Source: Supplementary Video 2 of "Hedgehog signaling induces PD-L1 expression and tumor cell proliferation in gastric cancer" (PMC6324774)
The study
The authors grow organoids from stomach tumours of mice expressing activated GLI2 in Lgr5 stem cells (mTGOs), and study Hedgehog signalling, the checkpoint ligand PD-L1 and immune cells in gastric cancer.

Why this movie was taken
It belongs to the co-culture experiments. Bone marrow-derived dendritic cells were pulsed with organoid conditioned medium, cultured with CD8+ cytotoxic T cells from spleen, then embedded with organoids in Matrigel. The video list says a PD-L1 inhibitor was present; the methods variously call the drug a PD-1 inhibitor (nivolumab) or PD-L1 inhibitor. Imaging is brightfield, with no fluorescent marker, on an inverted confocal microscope at 37°C, every 15 min for up to 16 h. No clock, scale bar or labels are visible in the two frames seen. These show different fields, so the file may join several clips, possibly of different conditions.

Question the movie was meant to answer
How do the organoids and the surrounding cells behave over time in co-culture with the inhibitor?

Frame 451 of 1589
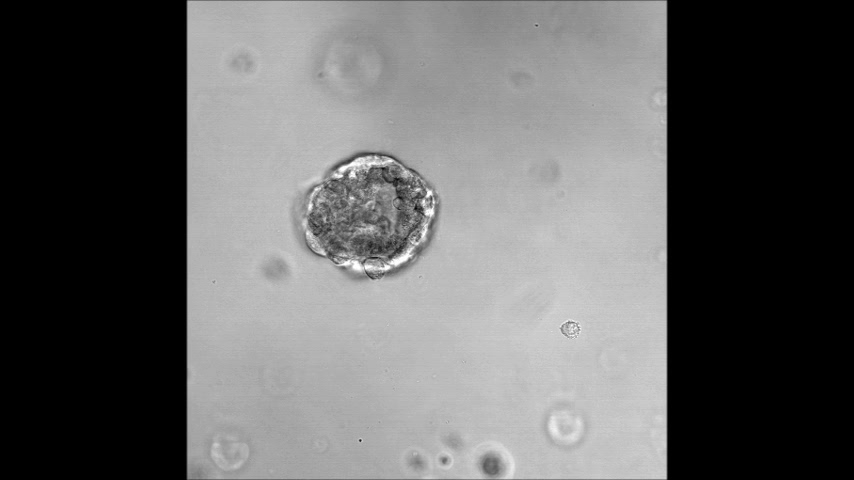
This clip tests the drug on gastric tumour epithelium by itself: its title lists only tumour organoids and PD-L1 inhibitor, with no dendritic or T cells. The preceding clip combined tumour organoids with unpulsed dendritic cells and cytotoxic T cells (CTL), and its organoids kept closed borders. PD-L1 restrains killing by engaging PD-1 on a T cell, so blocking it here should have no T cell to release. Any change in this organoid is therefore a baseline for the epithelium, the drug and the gel, against which later killing must be judged.

The organoid is one cohesive body, its cells holding a continuous, gently scalloped outer border. Its interior is dense and granular, which suggests packed cells or shed debris, with a paler pocket that may be remaining lumen. One rounded profile bulges from the rim and could be an epithelial cell being extruded or a bleb. A single granular cell with a ruffled edge lies free in the gel; since no immune cells are listed, it is probably a stray epithelial or stromal cell, though nothing marks it. The gel holds few other bodies, unlike the crowded unpulsed clip.

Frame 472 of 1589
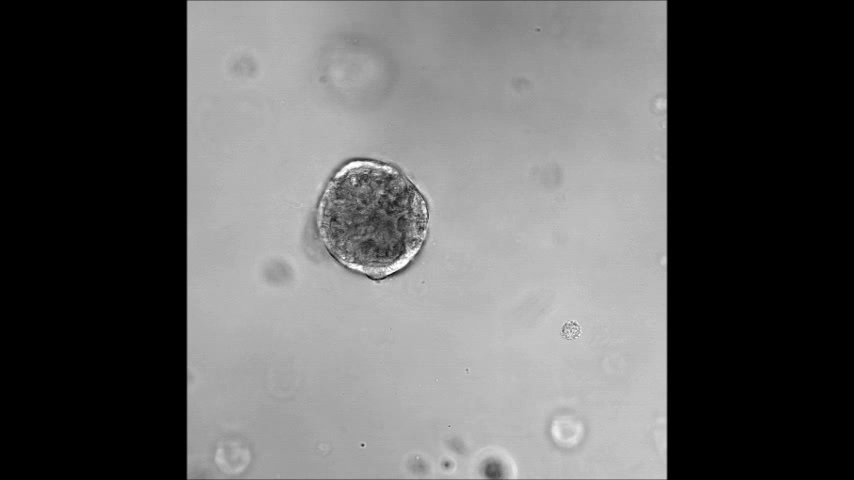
The organoid contracts into a rounder, smoother ball while its epithelium stays sealed. It narrows by about a seventh across one axis, with both flanks pulling in, and barely changes along the other; most of this happens in the first image step. The scallops flatten and the pale pocket fills with dense, granular material. Probably the lumen is losing fluid while actomyosin tension, carried between cells by their junctions, rounds up the body. The rim is sharp throughout, so blur does not explain the narrowing, though rotation or a new section through an irregular ball could. With no T cells listed, this contraction needs no immune attack, and the first clip's organoids also changed most in their opening images, so a response to the start of imaging or to settling gel is plausible.

The rounded profile at the rim sinks to a small peak instead of detaching, which weakens the extrusion reading and fits a bleb or cell drawn back into the surface. The lone cell stays in place and only its ruffled edge changes.

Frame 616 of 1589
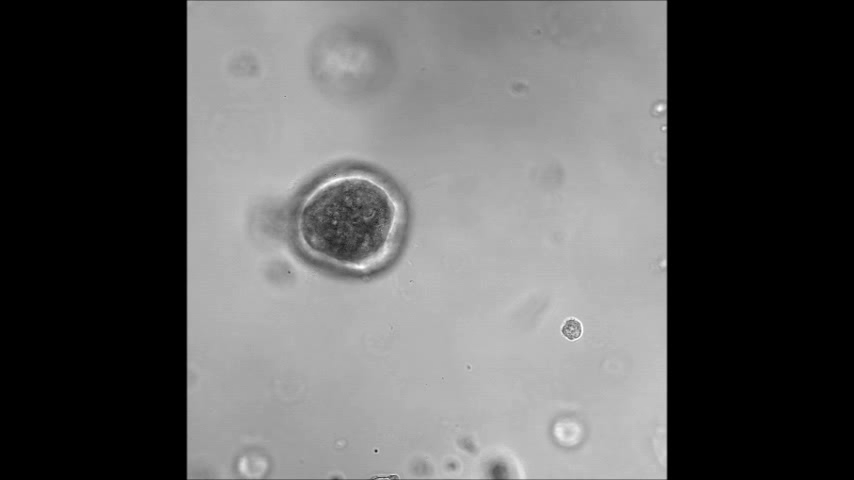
The organoid shifts bodily through the gel, by roughly a fifth of its diameter, toward a second mass that now projects from its flank. That lobe, barely visible at first, emerges early and then extends while lying out of focus. It could be an epithelial bud or a cluster of extruded cells; rotation could also be bringing an existing lobe into view. Small bodies nearby hold position, so stage drift does not explain the movement. With no immune cells listed, the cells may be pulling on matrix through integrins, or softened gel may be letting the organoid settle.

The epithelium keeps one closed outline and the rim's small peak smooths away. The earlier narrowing happened while the rim was sharp, but the smaller-looking core and widening halo now are probably mostly defocus, so further compaction is unproven.

The lone cell loses its ruffled edge and becomes rounder and sharply outlined without migrating; focus may contribute. The body as a whole shows that drug-treated organoids can move and change section with no T cell involved.

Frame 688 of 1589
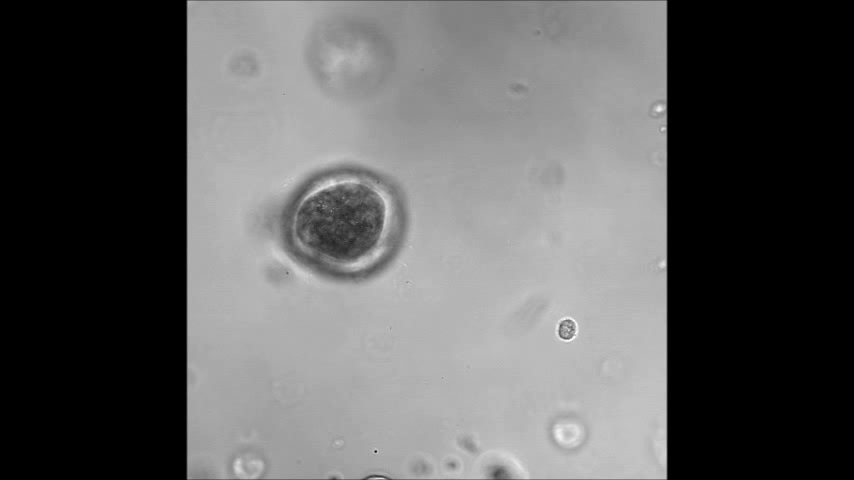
The organoid keeps creeping slowly toward the side bearing the out-of-focus lobe, and its epithelium remains one closed body. Its surroundings mostly hold position, so this is local movement: the cells may be pulling on the matrix, or the ball may be settling or rolling in soft gel. The internal texture blurs and the halo broadens, which fits a drift out of the focal plane better than real shrinkage.

The lobe does not grow further. It fades as the organoid's edge closes over it, which weakens my idea of an extending bud and favours rotation or overlap at another depth.

The lone granular cell becomes more oval without clearly shrinking, and shifts toward the organoid by about a quarter of its width. It is probably a rounded, poorly adherent cell being jostled; it shows no directed pursuit. The rest of the gel stays nearly still from image to image, as expected where no motile immune cells were added.

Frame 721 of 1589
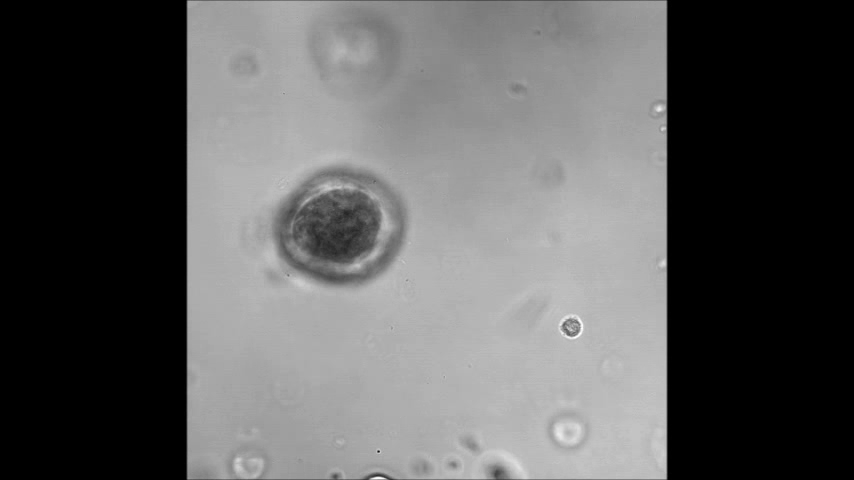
The organoid keeps creeping slowly the same way and stays one closed epithelial body. Its core loses fine granularity and its inner rim blurs late in the interval, while the lone cell and other small bodies stay about as sharp as before. This ball is therefore probably moving in depth or rolling, rather than losing cell borders. The larger out-of-focus body nearby, perhaps a second organoid, also blurs and spreads but shifts the opposite way, so the two are not sliding together; each is probably settling or rolling by itself in soft gel, although local traction is not excluded. The lobe beside the organoid fades further, again fitting rotation or depth.

The lone cell goes from oval to round and shifts by about a quarter of its width, this time away from the organoid. This cancels its earlier approach and suggests passive jostling or weak shape change rather than chemotaxis. Its subtly changing edge may mean its cortex is still active, but without a viability marker I cannot tell.

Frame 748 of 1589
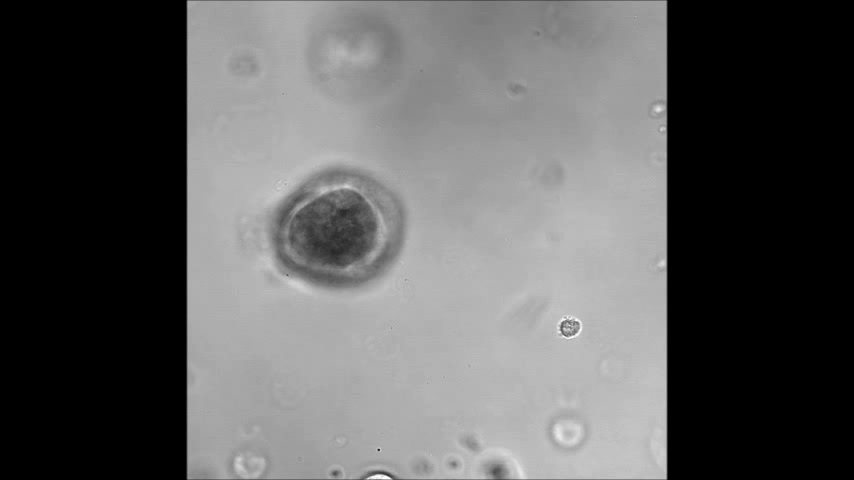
The organoid is probably still rolling or sinking in the gel as an intact body, and it now presents a different cross-section of itself. The dense core shifts slightly toward the faint lobe and turns from oval to angular, with one flattened shoulder, while the outer outline holds nearly still. Uniform contraction would not make the core off-centre like this. A tilting, irregular ball would, though cells locally tightening their actomyosin could also reshape it. The surrounding band widens and greys on the side away from the lobe, so part of it may be real epithelium lying out of focus around packed luminal material; my earlier reading of it as mostly defocus is less secure.

The lone cell regains a knobbly edge with small protrusions while barely moving. This supports an active cortex, since the earlier rounding was reversible, but blebbing of a dying cell could look similar. It makes no contact with the epithelium, which stays closed under the drug alone.

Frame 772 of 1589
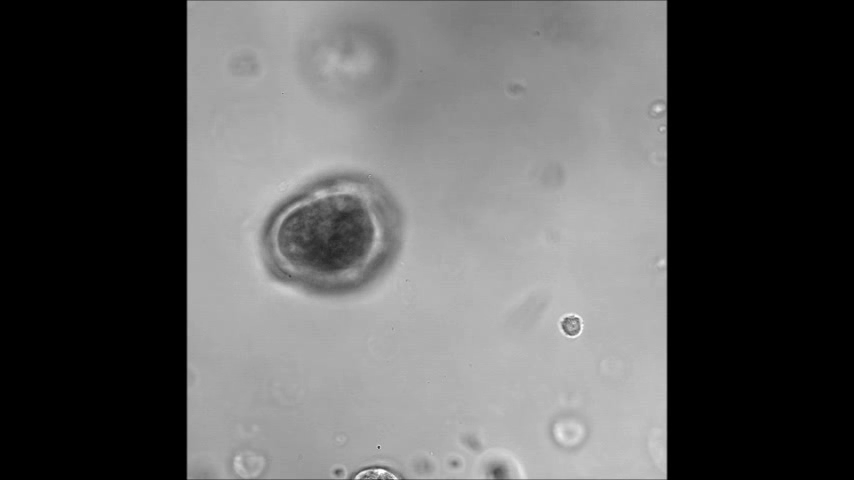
The organoid now stretches toward the side where the lobe lay, still as one closed epithelial body. Its leading flank advances while the opposite flank barely moves, and the dense core lengthens with it from angular to a broad egg shape. Most of this comes late in the interval, after a near pause. Because the core broadens again, sustained contraction looks unlikely. A rolling, irregular ball bringing its longer axis into view fits best, although cells pushing or pulling locally on the matrix could also elongate it. The faint lobe disappears as the advancing edge covers it, so it is probably overlapped rather than shed.

The blurred neighbouring body drifts a little the same way while small bodies hold still, which favours heavy structures shifting in soft gel. A granular body, perhaps another organoid, also enters further at the field's edge.

The lone cell smooths and rounds again after a few beads appear along one side, so its edge changes reversibly, which argues against terminal blebbing. PD-L1 inhibitor alone has left this epithelium closed.

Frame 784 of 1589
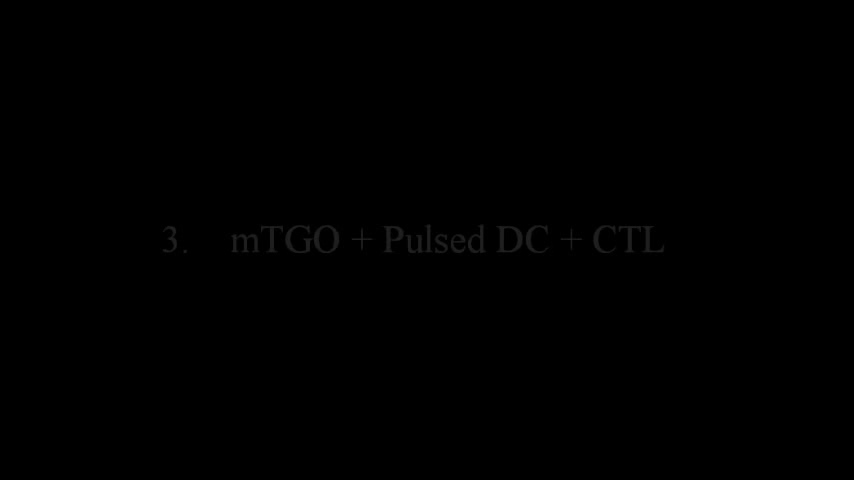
No cells are visible now. The drug-only organoid's sequence ends with its epithelium intact, and a title announces a third condition: tumour organoids (mTGO) with pulsed dendritic cells and cytotoxic T cells (CTL). In this setup the dendritic cells should have primed the CD8+ T cells with tumour antigens. The title names no inhibitor, although the previous one did, so this is almost certainly the undrugged mixture, in which any PD-L1 on the tumour cells could engage PD-1 and blunt T cell signalling. If the T cells are held back, the organoid could survive despite immune contact, while killing here would show that the checkpoint is not a complete block.

The clip just ended sets one baseline: an organoid given only PD-L1 inhibitor rounded up, drifted in the gel and blurred, yet stayed closed. It contained no T cells to release, so its survival says nothing about checkpoint blockade.

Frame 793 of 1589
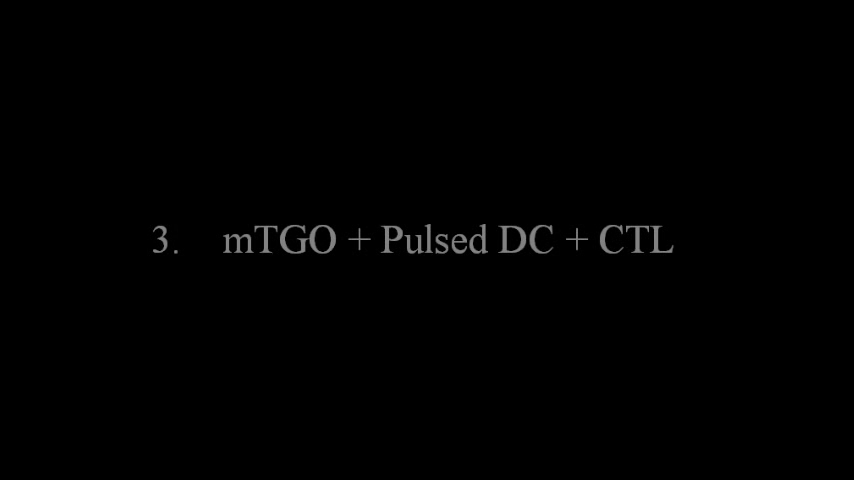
The organoids and immune cells are out of view throughout this interval, so it shows no biological change and gives no evidence for or against killing. The condition title only becomes clearer, and still reads tumour organoids with pulsed dendritic cells and cytotoxic T cells.

The contrast with the first condition is antigen: there the dendritic cells were unpulsed, so T cells should have met little organoid antigen before embedding. If pulsing matters, damage here should exceed that clip. The informative signs would be immune cells staying in contact with the epithelium, followed by local blebbing, shedding or loss of the closed border. Rolling, a change of focus, or the early loss of a visible lumen, which a small cyst already showed with unpulsed cells, would not count as killing.

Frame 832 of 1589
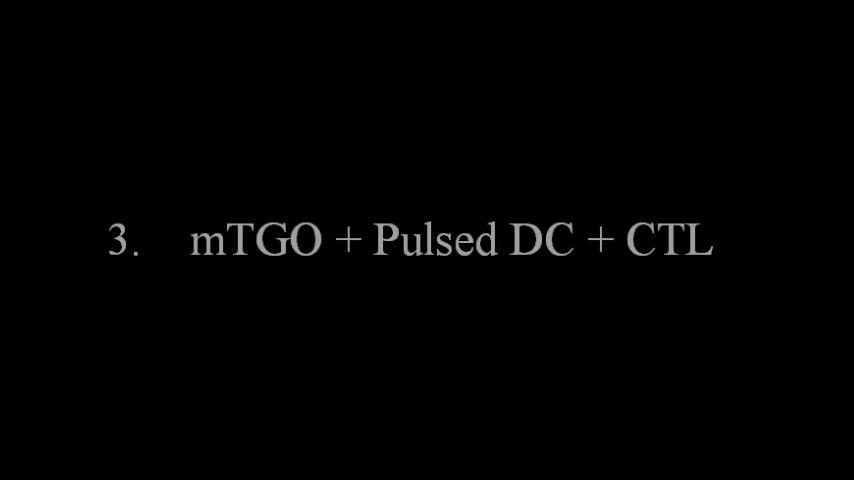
The tumour organoids and immune cells remain out of view, so nothing biological changes here and the question of killing is untouched. The condition title brightens and then begins to fade with the same wording throughout: tumour organoids, pulsed dendritic cells and cytotoxic T cells. No drug is added to it, so the PD-1 brake should be free to act if the tumour cells display PD-L1.

If the next clip shows this mixture, its T cells will have met pulsed dendritic cells before embedding, according to the methods, so any killing could begin early rather than after days of priming. In related human gastric tumour organoid work, dendritic cells pulsed with organoid medium were likewise cultured with CTLs for 24 hours before organoid co-culture (PMC8699100). That timing is an expectation, not something seen yet.

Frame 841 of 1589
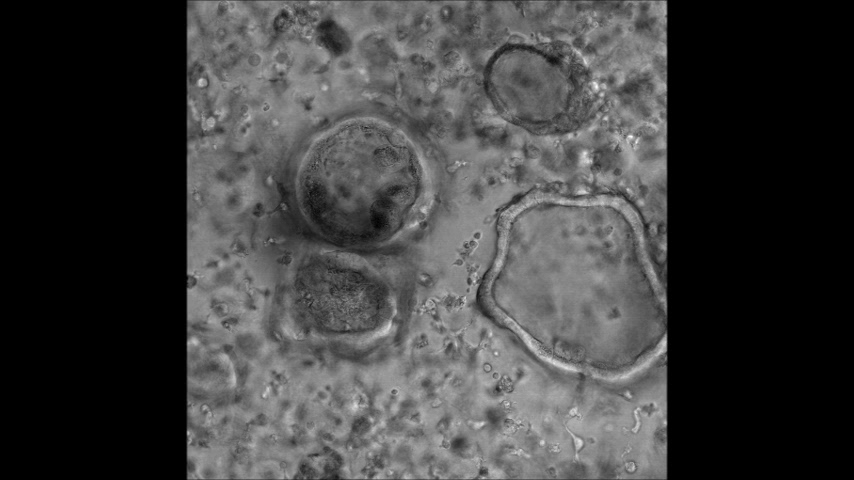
The tumour organoids now sit among many small cells, and their epithelia are still largely intact at the start of this clip. The largest organoid keeps an open lumen behind a thin, continuous wall, which implies working junctions and retained fluid; its angular, slack outline suggests low luminal pressure or uneven pull from the gel. Two denser neighbours press together, probably filled with shed cells and debris or cut near their surface.

The small round cells are probably mostly T cells, and a few elongated ones with tapering processes near the large organoid could be dendritic or crawling T cells, though shape alone cannot prove it. They crowd the gel as in the unpulsed first clip and unlike the sparse drug-only clip, which fits immune cells having been added here.

Granular cells crowd one flank of the smaller oval organoid, where its border is hard to follow. This could be immune attachment, dying epithelium or overlap in depth. One frame cannot show killing, so that flank is worth following.

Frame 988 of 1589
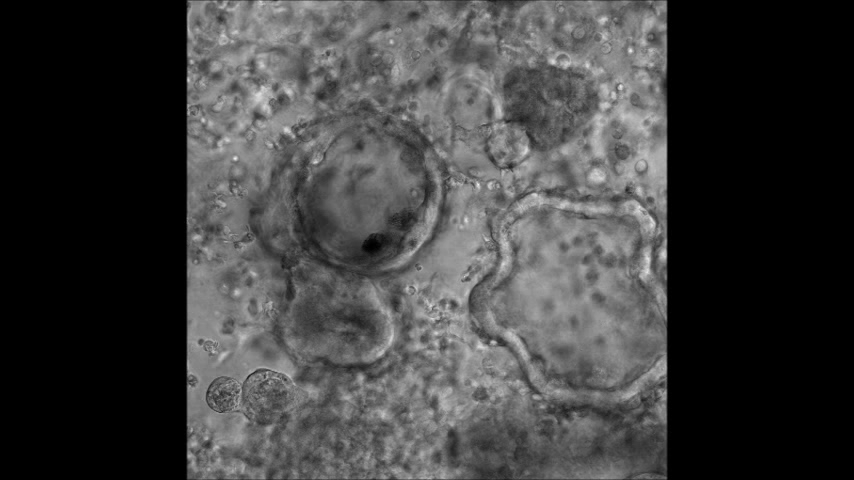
The large tumour organoid first fills out, its section growing by roughly a seventh in height over the first half of the interval, then its wall thickens and folds inward beside the small-cell cluster while the epithelium stays continuous. Lumen fluid may be leaking, so stretched cells become taller and the slack sheet folds. However, the round organoid's section widens over the same early images and other bodies come into focus, so a focal plane passing the middle of these hollow balls and then cutting sloping walls explains much of the sequence. Net collapse is unproven.

The small cells keep changing position and shape, as motile immune cells would, and a few come close to the folding wall. No local breach follows.

The oval organoid changes most: granular material spreads from the flank I flagged, its clear lumen shrinks over about eight images, and a dark granular mass remains from midway. This would fit epithelial death and collapse, but a section moving onto the wall would look similar, and a small cyst lost its lumen as quickly with unpulsed dendritic cells. The round organoid stays closed and its luminal debris becomes more compact.

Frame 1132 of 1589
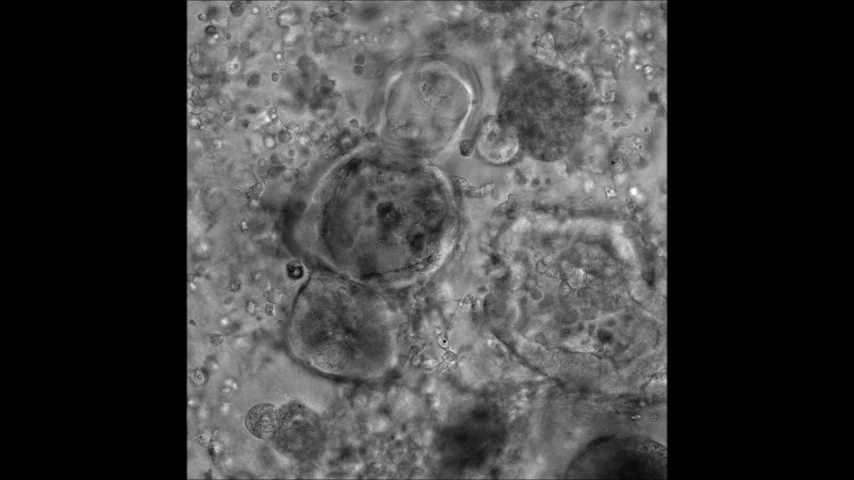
The large tumour organoid loses its clear, hollow form as its lumen fills with rounded, granular cells or debris and its section shrinks from opposite sides, by about a sixth in height. Its wall folds first, pinching into a sharp notch by the middle of the interval, then blurs and becomes harder to trace. Epithelial cells may be detaching into the lumen as the slack sheet buckles, through anoikis or immune killing. However, a focal plane moving toward the organoid's floor would also shrink the section, reveal settled debris and slope the wall, and the neighbouring cyst sharpens at the same time. A breach is not proven.

Small cells gather in and around the notch through many images, and a branched cell, possibly dendritic, appears nearby late on. The fold began before this contact became obvious, so immune attack need not have caused it.

The dark granular mass becomes rounder and recovers no lumen. Since focus seems to keep moving one way, this cannot separate real collapse from a lasting section through its wall. The round organoid stays closed while more luminal clumps become visible, and its lower neighbour keeps a smooth border, so any damage is uneven.

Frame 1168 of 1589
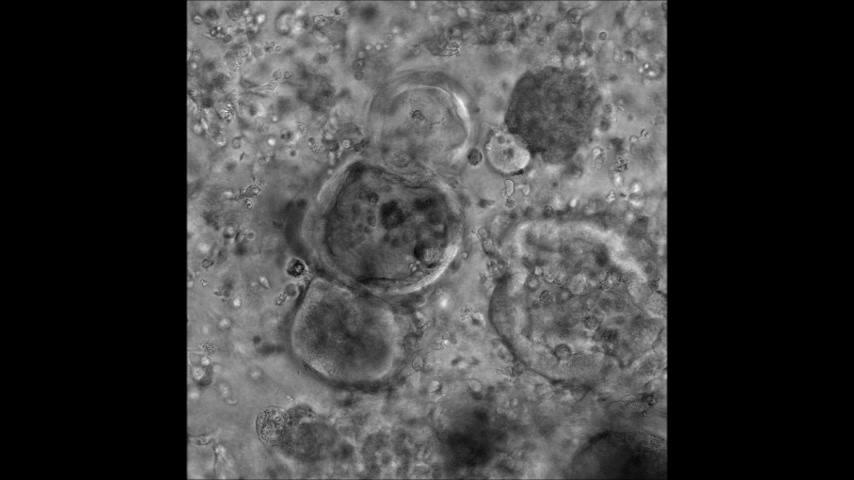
The large tumour organoid is probably still losing its open lumen: the last clear pocket gives way to packed, rounded cells or debris midway through the interval. Its section keeps getting smaller as its upper far flank slopes inward, while the opposite side keeps a smooth, thick border, so it shrinks and buckles unevenly. Shedding into the lumen would explain the filling, but a changing section through settled debris still could too.

Small granular cells stay clustered at the folded corner, while the branched cell and the elongated cells beside the round organoid are gone from view early on. That quick turnover fits motile immune cells scanning the gel, or moving in depth. Lasting contact at the corner makes T cell attack plausible, but no cell is seen breaching the wall.

The round organoid now buckles too: its inner border flattens and dents on the side facing the neighbouring cyst, with no small-cell cluster there, while its rim stays closed. More discrete dark bodies and a vesicle-like one appear inside, perhaps dying, shed cells. The dark mass shifts slightly and its edge turns bumpier, still with no lumen.

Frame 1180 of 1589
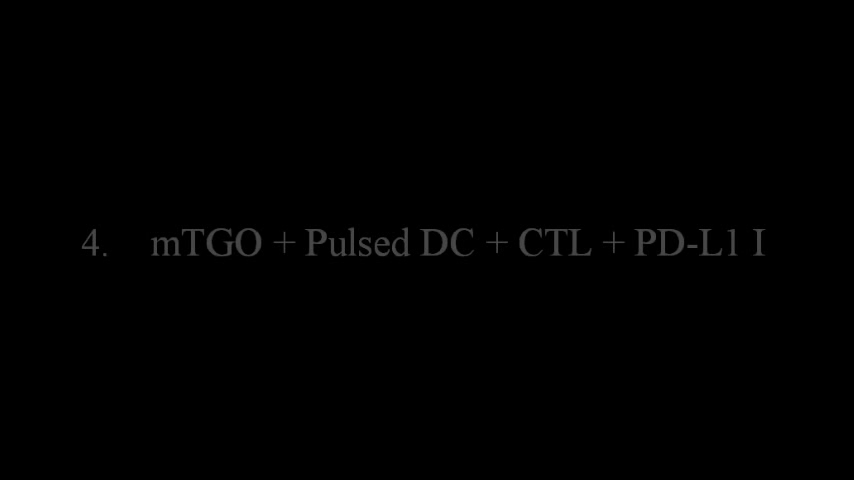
The tumour organoids and immune cells of the third condition leave view with the round organoid still closed and the large one still traceable, if packed and buckled. No breach by a T cell was ever seen. The new title names a fourth condition: the same kind of tumour organoids, pulsed dendritic cells and cytotoxic T cells, now with a PD-L1 inhibitor.

This completes the comparison: unpulsed cells, drug alone, primed cells, and primed cells with drug. The third clip's T cells were therefore undrugged. Any PD-L1 on the tumour cells could have engaged PD-1, recruited SHP2 and damped T cell receptor signalling, as known from other work (PMC8121797). That could explain the patchy changes despite immune contact, but so could shedding, lumen collapse or focus drift.

If that brake matters, T cells in the next clip should destroy epithelium faster and more widely than in the third, starting where they stay attached. Nothing seen so far tests this, because the drug-only clip had no T cells.

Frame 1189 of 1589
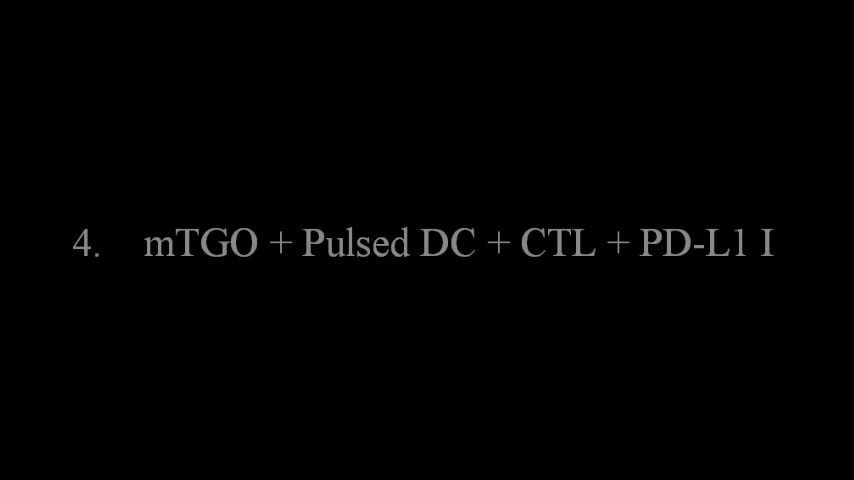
The tumour organoids and immune cells stay out of view, so nothing biological changes here and the drug's effect on T cell attack is still untested. The title only becomes clearer, naming tumour organoids, pulsed dendritic cells, cytotoxic T cells and a PD-L1 inhibitor.

The wording, shared with the drug-only condition, favours a blocker of the ligand over nivolumab, which binds PD-1 on the T cell, although the paper's mixed naming keeps this open. The difference matters: several approved PD-1 antibodies do not bind mouse PD-1 (PMC11088064), so a human-specific one might release nothing here. A PD-L1 blocker would cover the ligand on tumour epithelium and also on dendritic cells, whose PD-L1 restrains T cell priming in mouse tumours (PMC7518441). Better killing in the next clip could therefore come from either partner.

Faster, wider damage would fit checkpoint release, but with one field per condition, differences in starting health or T cell number could produce it too.

